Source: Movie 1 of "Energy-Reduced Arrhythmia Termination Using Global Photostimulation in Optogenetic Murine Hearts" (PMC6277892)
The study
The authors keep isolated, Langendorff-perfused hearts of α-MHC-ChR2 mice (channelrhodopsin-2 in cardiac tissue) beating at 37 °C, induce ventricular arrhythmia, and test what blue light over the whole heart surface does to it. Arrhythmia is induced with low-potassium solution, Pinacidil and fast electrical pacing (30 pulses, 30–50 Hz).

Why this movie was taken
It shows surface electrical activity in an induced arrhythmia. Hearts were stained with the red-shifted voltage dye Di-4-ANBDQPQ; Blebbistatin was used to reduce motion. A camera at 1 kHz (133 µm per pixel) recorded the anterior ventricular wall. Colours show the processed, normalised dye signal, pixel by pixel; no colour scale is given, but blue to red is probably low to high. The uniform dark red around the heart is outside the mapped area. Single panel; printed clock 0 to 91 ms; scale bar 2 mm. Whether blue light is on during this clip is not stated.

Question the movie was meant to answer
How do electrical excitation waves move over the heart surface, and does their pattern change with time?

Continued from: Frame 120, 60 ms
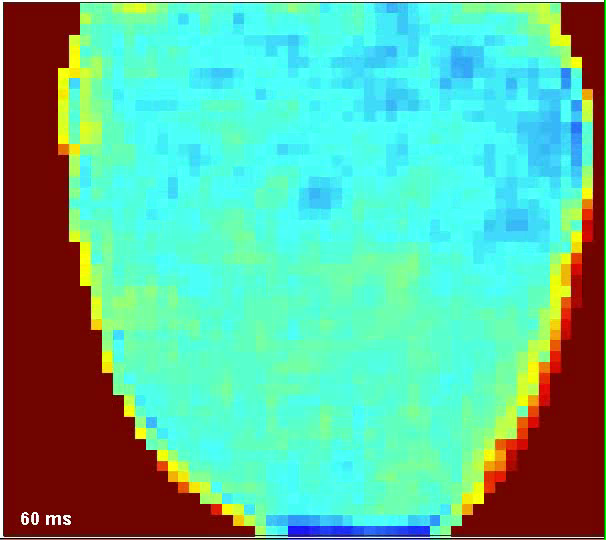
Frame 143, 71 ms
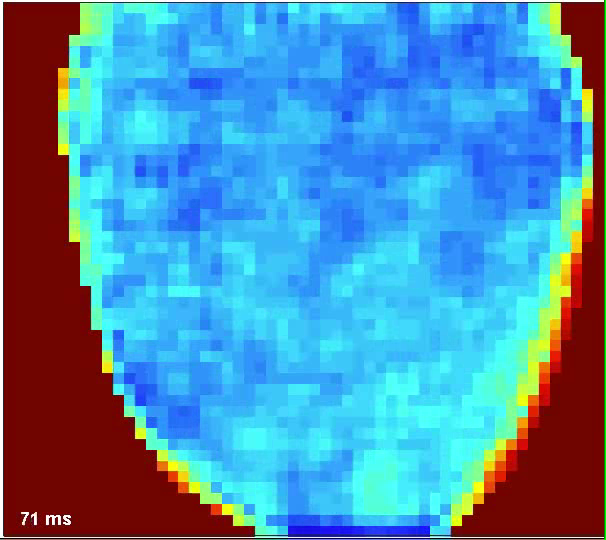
The anterior wall is settling into the low-voltage phase between activations, and its myocytes have probably regained much of their excitability. The signal keeps falling for 11 ms without a sharp front. It drops first at the base, especially along the left ventricular margin, then in patches down the right ventricular wall and beside the early-firing apical site. The left ventricular side of the apex trails. This order partly echoes activation and fits cells repolarising locally.

The fall is now much slower, about 1% of the display range per millisecond against nearly 2% over the previous 12 ms and almost 4% at 40–48 ms. A slow late tail of repolarisation would behave this way, although within this interval the decline is nearly straight rather than flattening, so residual motion or baseline drift could add to it.

No second upstroke has crossed this surface since the basal onset at 16–17 ms, so the local cycle exceeds about 54 ms. The wall has now fallen to the average level it had at about 14 ms, just before that onset. If the arrhythmia were repeating every 57 ms or so, another wave would be almost due.

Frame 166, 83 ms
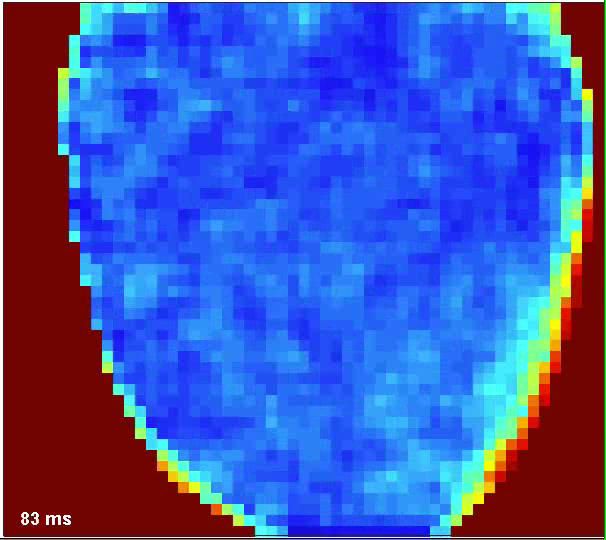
The expected next wave has not come, and the anterior wall is settling deeper into the quiet phase, with myocytes probably excitable across most of the surface. Over 12 ms the signal falls steadily with no front. The apex still sits slightly above the base, mostly on its left ventricular side, which catches up by 83 ms, shrinking the raised area to a strip beside the lateral rim, where edge motion remains the likeliest cause.

The falling levels of the opening milliseconds recurred about 57 ms later, with regional estimates spread over roughly 50–62 ms. A steady rhythm of that length would have brought another wave to the basal margin at about 67–79 ms, most likely near 74 ms. Other arrhythmias in this preparation turn at about 20 Hz, or 50 ms (PMC10729946). Instead the basal muscle has gone about 66 ms without re-excitation, and most of the wall is already lower than at any time before the first wave. The rhythm has at least slowed, and may have stopped.

The way the wall settles also differs from the previous beat. At 0–6 ms the left ventricular side was highest, whereas at the same average level after this wave the apex was highest and the base lowest. Successive beats therefore probably left this surface in different patterns.

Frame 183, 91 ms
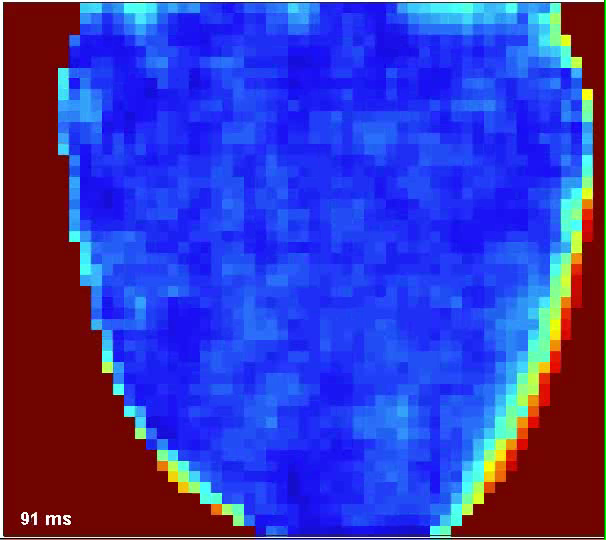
The anterior wall is at its quietest, with most myocytes probably excitable and no wave to excite them. The signal keeps sinking over 8 ms and the base-to-apex difference almost vanishes, leaving nearly the whole surface lower than at any time before the first wave. The strip beside the left lateral rim narrows again, as a fading tail or edge motion would.

From about 86–88 ms a thin strip at the basal border rises modestly, but it does not behave like a wave. It lies toward the midline from the corner where the first wave entered, that corner is itself falling, and the rise stays within a few tenths of a millimetre of the border. A similar flicker appears at the right ventricular end of the border. The first wave, within 4 ms of its onset, had strongly depolarised the muscle well inside this margin. Edge motion is therefore the likelier cause.

The basal muscle has now gone at least 74 ms without re-excitation, well beyond the roughly 57 ms that the earlier rhythm suggested. The authors describe the clip as a wave collision that annihilates the arrhythmic pattern, and the surface agrees: two waves fused, neither left a surviving front here, and the next beat failed to appear. Muscle out of view, or a late beat after 91 ms, cannot be excluded.

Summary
The mouse ventricle is a sheet of cardiomyocytes. Sodium current depolarises each cell, gap junctions pass excitation on, and potassium currents restore rest; Pinacidil's K-ATP opening probably shortens this phase. From 0 to about 20 ms the anterior wall sinks to a low signal, probably ending an earlier beat. At 16–17 ms, myocytes at the basal, probably left ventricular, margin depolarise, and a front crosses the wall, speeding up from about 0.2 to 0.4–0.5 mm/ms (up to about 30% more if the printed scale bar is right). At about 31 ms a separate site fires on the right ventricular side of the apex. The waves merge at 36–39 ms and probably extinguish each other; late lateral right ventricular muscle is captured by about 40 ms. Repolarisation first dips at the basal margin by about 29 ms, spreads inward from 36–37 ms, shows at the apex by 41 ms and involves nearly the whole wall by 42–48 ms. The signal then falls ever more slowly to 91 ms, leaving muscle probably excitable, and no further wave arrives.

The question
The movie answers this. Excitation moves as broad fronts: a basal wave (23–35 ms) meets an apical one (31–37 ms), and they fuse without a visible rotor. The pattern changes within the beat, from one wavefront to two, then fusion and widespread recovery. It probably also changes between beats. The previous beat faded with the left ventricular side highest, this one with the apex highest. Matching signal levels suggest the arrhythmia had been repeating about every 57 ms, yet at least 74 ms pass without re-excitation of the base. That fits the authors' description, a wave collision that annihilates the arrhythmic pattern. One surface and 91 ms cannot exclude a surviving wave out of view, nor separate re-entry from focal firing. No illumination mark appears, unlike in the companion movies, so the arrhythmia probably ended without light; the clip does not test blue light.

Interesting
First, the apical site fires while less-activated muscle still separates it from the basal front. It could be a wave coming round from the posterior wall, or Purkinje or transmural breakthrough. I am fairly sure it is separate, but unsure of its source; panoramic mapping with endocardial recording, before and after Purkinje ablation, would help.

Second, muscle that fires later has a shorter action potential. Its width at half height falls from about 26 ms at the basal margin to about 15 ms at the apex and collision zone. Activation is spread over about 17 ms, but half-repolarisation over only about 5 ms. In rat hearts, later-activated muscle likewise repolarises sooner because coupled cells pull each other along, and simulations predict shorter action potentials where waves collide (PMC3792354). That would leave little voltage difference to restart a wave. My confidence is moderate, given normalisation and filtering; pacing the same heart from base and then apex should reverse the gradient if coupling, rather than regional potassium current, is the cause.

Third, the expected next beat is missing after the collision. Perhaps the apical wave was the arrhythmia's own returning front and the basal wave blocked its path. A longer panoramic recording, with similar beats that do and do not collide, could show whether collision is the cause or only precedes the stop.

